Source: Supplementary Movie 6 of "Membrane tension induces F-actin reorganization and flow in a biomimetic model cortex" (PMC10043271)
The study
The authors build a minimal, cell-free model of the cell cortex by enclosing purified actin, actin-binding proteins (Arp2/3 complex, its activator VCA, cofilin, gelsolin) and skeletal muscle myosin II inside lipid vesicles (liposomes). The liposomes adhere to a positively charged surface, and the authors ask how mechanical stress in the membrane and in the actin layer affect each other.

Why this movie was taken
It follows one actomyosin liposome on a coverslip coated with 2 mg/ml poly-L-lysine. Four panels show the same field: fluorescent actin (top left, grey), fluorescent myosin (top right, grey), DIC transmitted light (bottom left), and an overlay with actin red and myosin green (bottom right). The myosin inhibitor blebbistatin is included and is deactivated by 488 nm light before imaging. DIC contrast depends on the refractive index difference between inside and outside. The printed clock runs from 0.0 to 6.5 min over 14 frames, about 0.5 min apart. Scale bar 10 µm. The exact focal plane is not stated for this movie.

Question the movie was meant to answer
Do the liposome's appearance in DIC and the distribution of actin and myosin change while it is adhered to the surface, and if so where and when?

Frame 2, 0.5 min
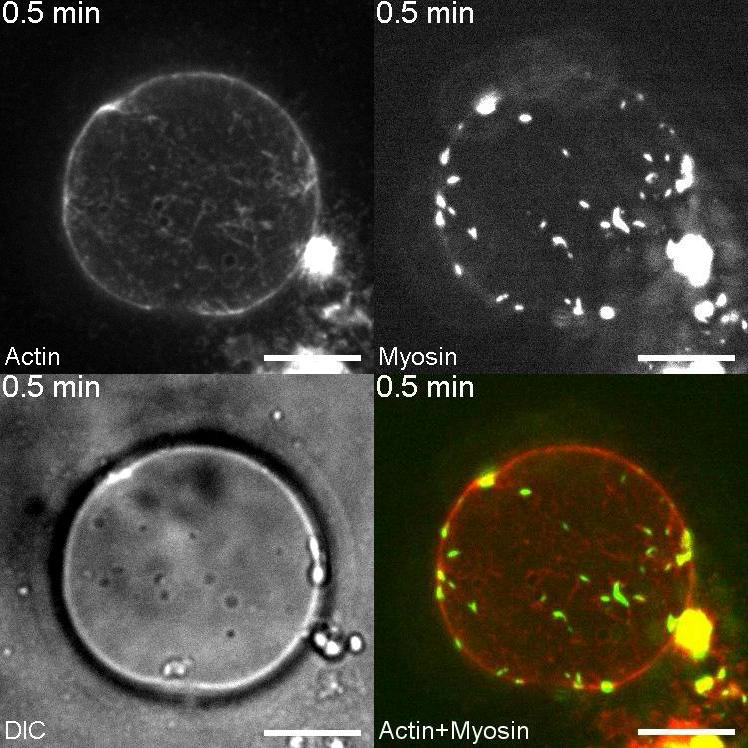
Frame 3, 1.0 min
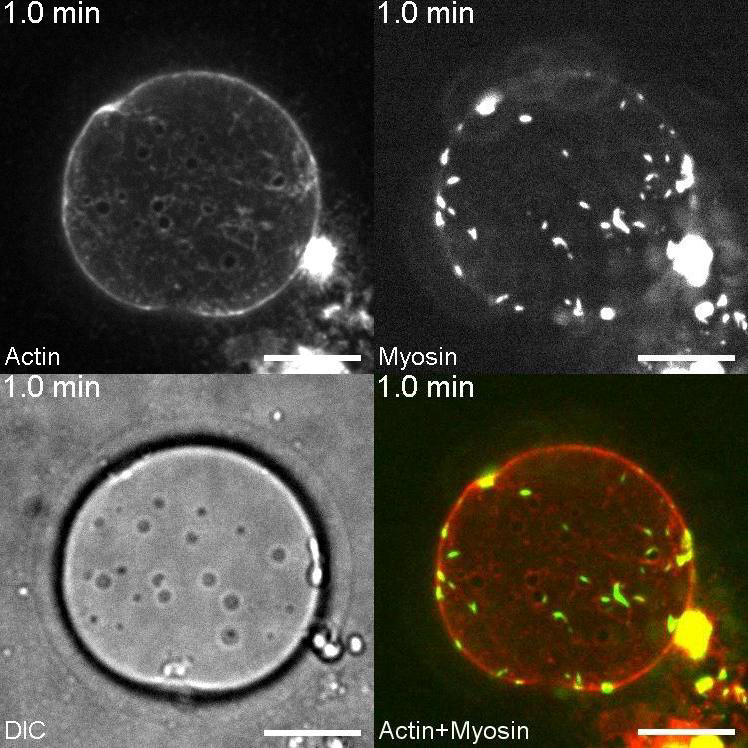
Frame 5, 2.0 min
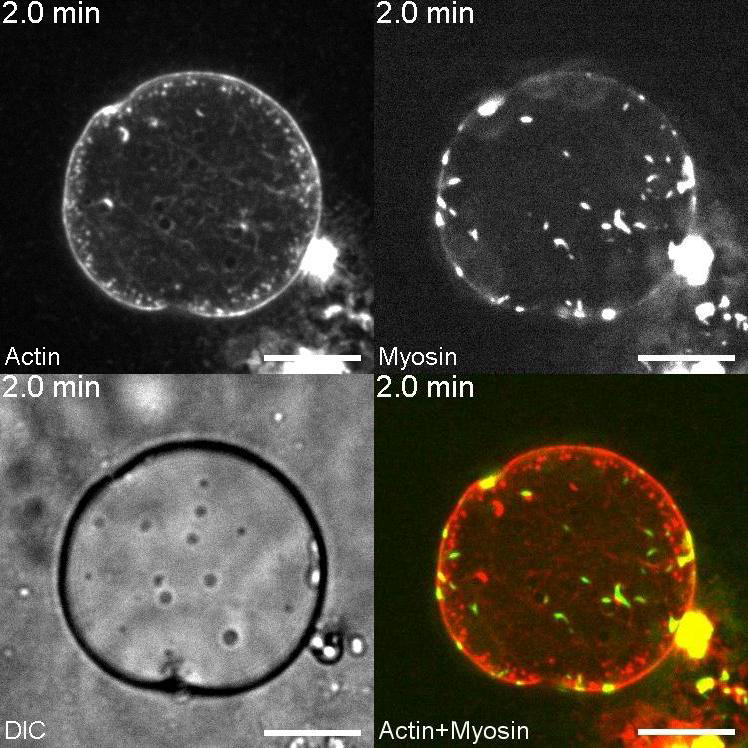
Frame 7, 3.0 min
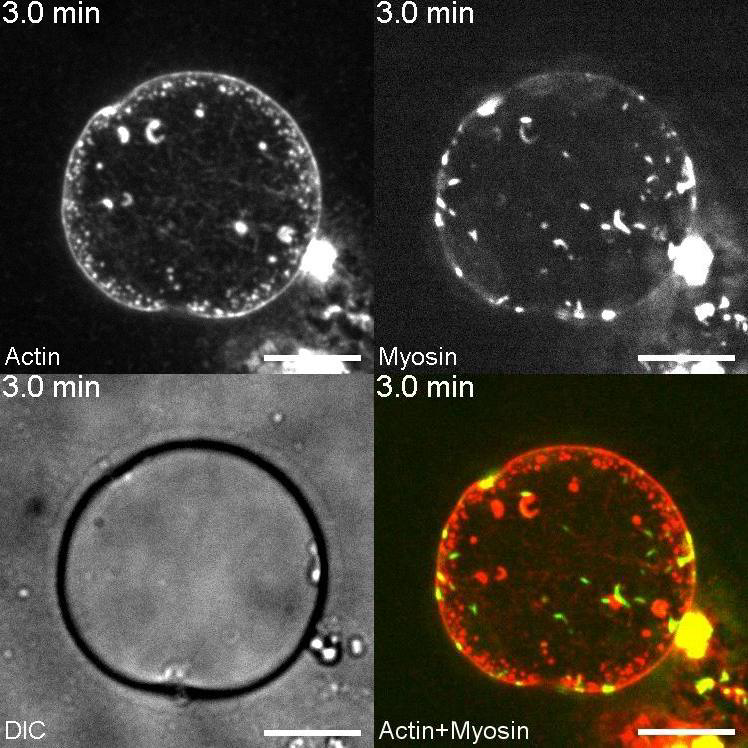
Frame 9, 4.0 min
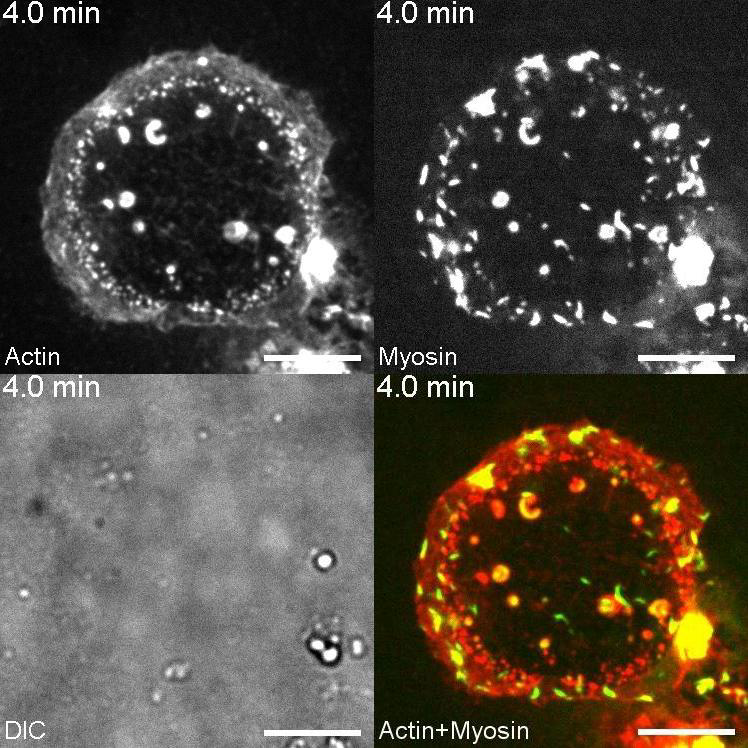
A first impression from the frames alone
Vanished blisters mark where actin patches form. Seen, with positions measured in the notes: 8 of 11 patches at 3.0 min and 10 of 13 at 3.5 min lie within 0.75 µm of a former round pocket, where chance would give about one or two. Most pockets leave no patch. Inference: as a trapped-medium blister closes, its loose cortex or membrane folds and gathers or nucleates actin, so a passing membrane shape leaves a lasting cortical structure.

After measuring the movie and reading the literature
Actin patches grow where membrane blisters had been
In one liposome stuck to a surface, 11 of 13 bright inner actin patches sat where small membrane blisters had been, often appearing after the blister could no longer be seen; the authors already report and discuss this.

The cause of these patches is not tested by any movie I opened, and the phenomenon is already in the source paper. What can be said is where and when the actin appears.

As the liposome sits on its sticky surface, round blisters open beneath it, peak at 1.5 min and fade from the DIC image by 2.5 min. Bright actin patches then appear on the adhered face. At 3.0 min, 11 of 13 inner patches lie within 0.75 µm of a former blister; at 3.5 min, 11 of 14. Shuffling blister angles at fixed radius gives about two. The match survives one-to-one pairing and a deeper cut from the rim, 7 of 11 to 10 of 11. Twelve of 26 clear blisters gain actin, against 3-10% of bare sites, and 8 of those 12 gains start at 2.5 min or later. Growth often begins at one edge and curls into a C.

The repeat is weak. In Movie 5, 4 of 10 patches match (p=0.016), but only 1 or 2 of 7 once patches near the rim are removed (p=0.32-0.53). Movie 7, lacking Arp2/3, cofilin and gelsolin, could not be measured: my detector picked up texture. By eye it keeps actin rings after rupture without filled patches.

The paper names these patches 'clusters', says they persist after blisters disappear, and uses them to identify past blisters. Fig. 3f shows the sequence, Supplementary Fig. 7A is this movie, and the Discussion says some clusters occur after the blisters have gone, leaving the cause open between curvature, lipid exclusion and ATP leaking in.

The reader's folding idea cannot be confirmed or excluded without a membrane dye. Edge-first growth over a minute or so fits assembly better. I put leak-aided assembly at about 50%, curvature-driven assembly at 25% and folding at 15%. Against a simple Arp2/3 account, Fig. 3h shows about 43% still enriched without Arp2/3, cofilin or gelsolin, down from about 68%. A blister missing from DIC may also have lost optical contrast rather than flattened.

One pattern is not plotted in the paper as far as I found: blisters that lost contrast by 2.0 min gained actin in 9 of 13 cases, the others in 3 of 13 (p=0.047). It was chosen after looking, comes from one liposome, and is not significant in Movie 5.

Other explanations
1. Curvature, or VCA lipids pushed to the blister rim, recruits Arp2/3 while the blister exists; about 25%. For: edge-first C shapes; WASP prefers inward and saddle curvature in neutrophils; lasting rings in Movie 7 show that rim actin can outlast a blister (by eye), though without Arp2/3. Against: at most 2 of 12 blisters are still visible at onset, 14 of 26 blisters gain nothing, and the paper raises the same timing objection.
2. The reader's folding of loose cortex or membrane as the blister closes; about 15%. For: timing near collapse; only partial loss of enrichment without Arp2/3 (Fig. 3h). Against: growth continues for 0.5-1.5 min after DIC loss at several sites and starts at one edge, sometimes beside an open hole (1 site, frame 4). No membrane dye, so not excluded. The reader's 'or nucleates' overlaps with the first explanation.
3. Chance or shared radius; under 2% in this liposome. In Movie 5 it is not excluded once rim patches are removed.
4. Optics: loss of DIC contrast may mean equalised refractive index, not a flattened blister, so 'vanished' is itself an inference; saturation enlarges patches but does not create the position match.

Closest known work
PMC10043271 (source, opened): same phenomenon, same movie, same persistence and late onset. Left as new: only the position test against chance in one liposome, and the unproven contrast-loss link. PMC8719638 (opened, passages): WASP gathers at inward and saddle-shaped membrane deformations in neutrophils and drives actin there; living cells, beads, present deformations rather than past ones. PMC5915599 (opened, passages): Arp2/3 actin patches in giant vesicles set by capping protein; no adhesion blisters. PMC8185649 (abstract only): WAVE at saddle curvature in cells.

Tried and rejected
Chance overlap by angle shuffle, rigid rotation, one-to-one matching and deeper rim cut: rejected in this movie. Drift and panel offset: rejected. Distance from centre deciding which blisters leave actin: p=0.46; central four p=0.07-0.12; size p=0.13: not shown. Movie 5 with rim patches removed: match lost. Early contrast loss in Movie 5: not significant. Movie 7 quantification: detector unsuitable, discarded. Five literature searches found no closer precedent outside the source.

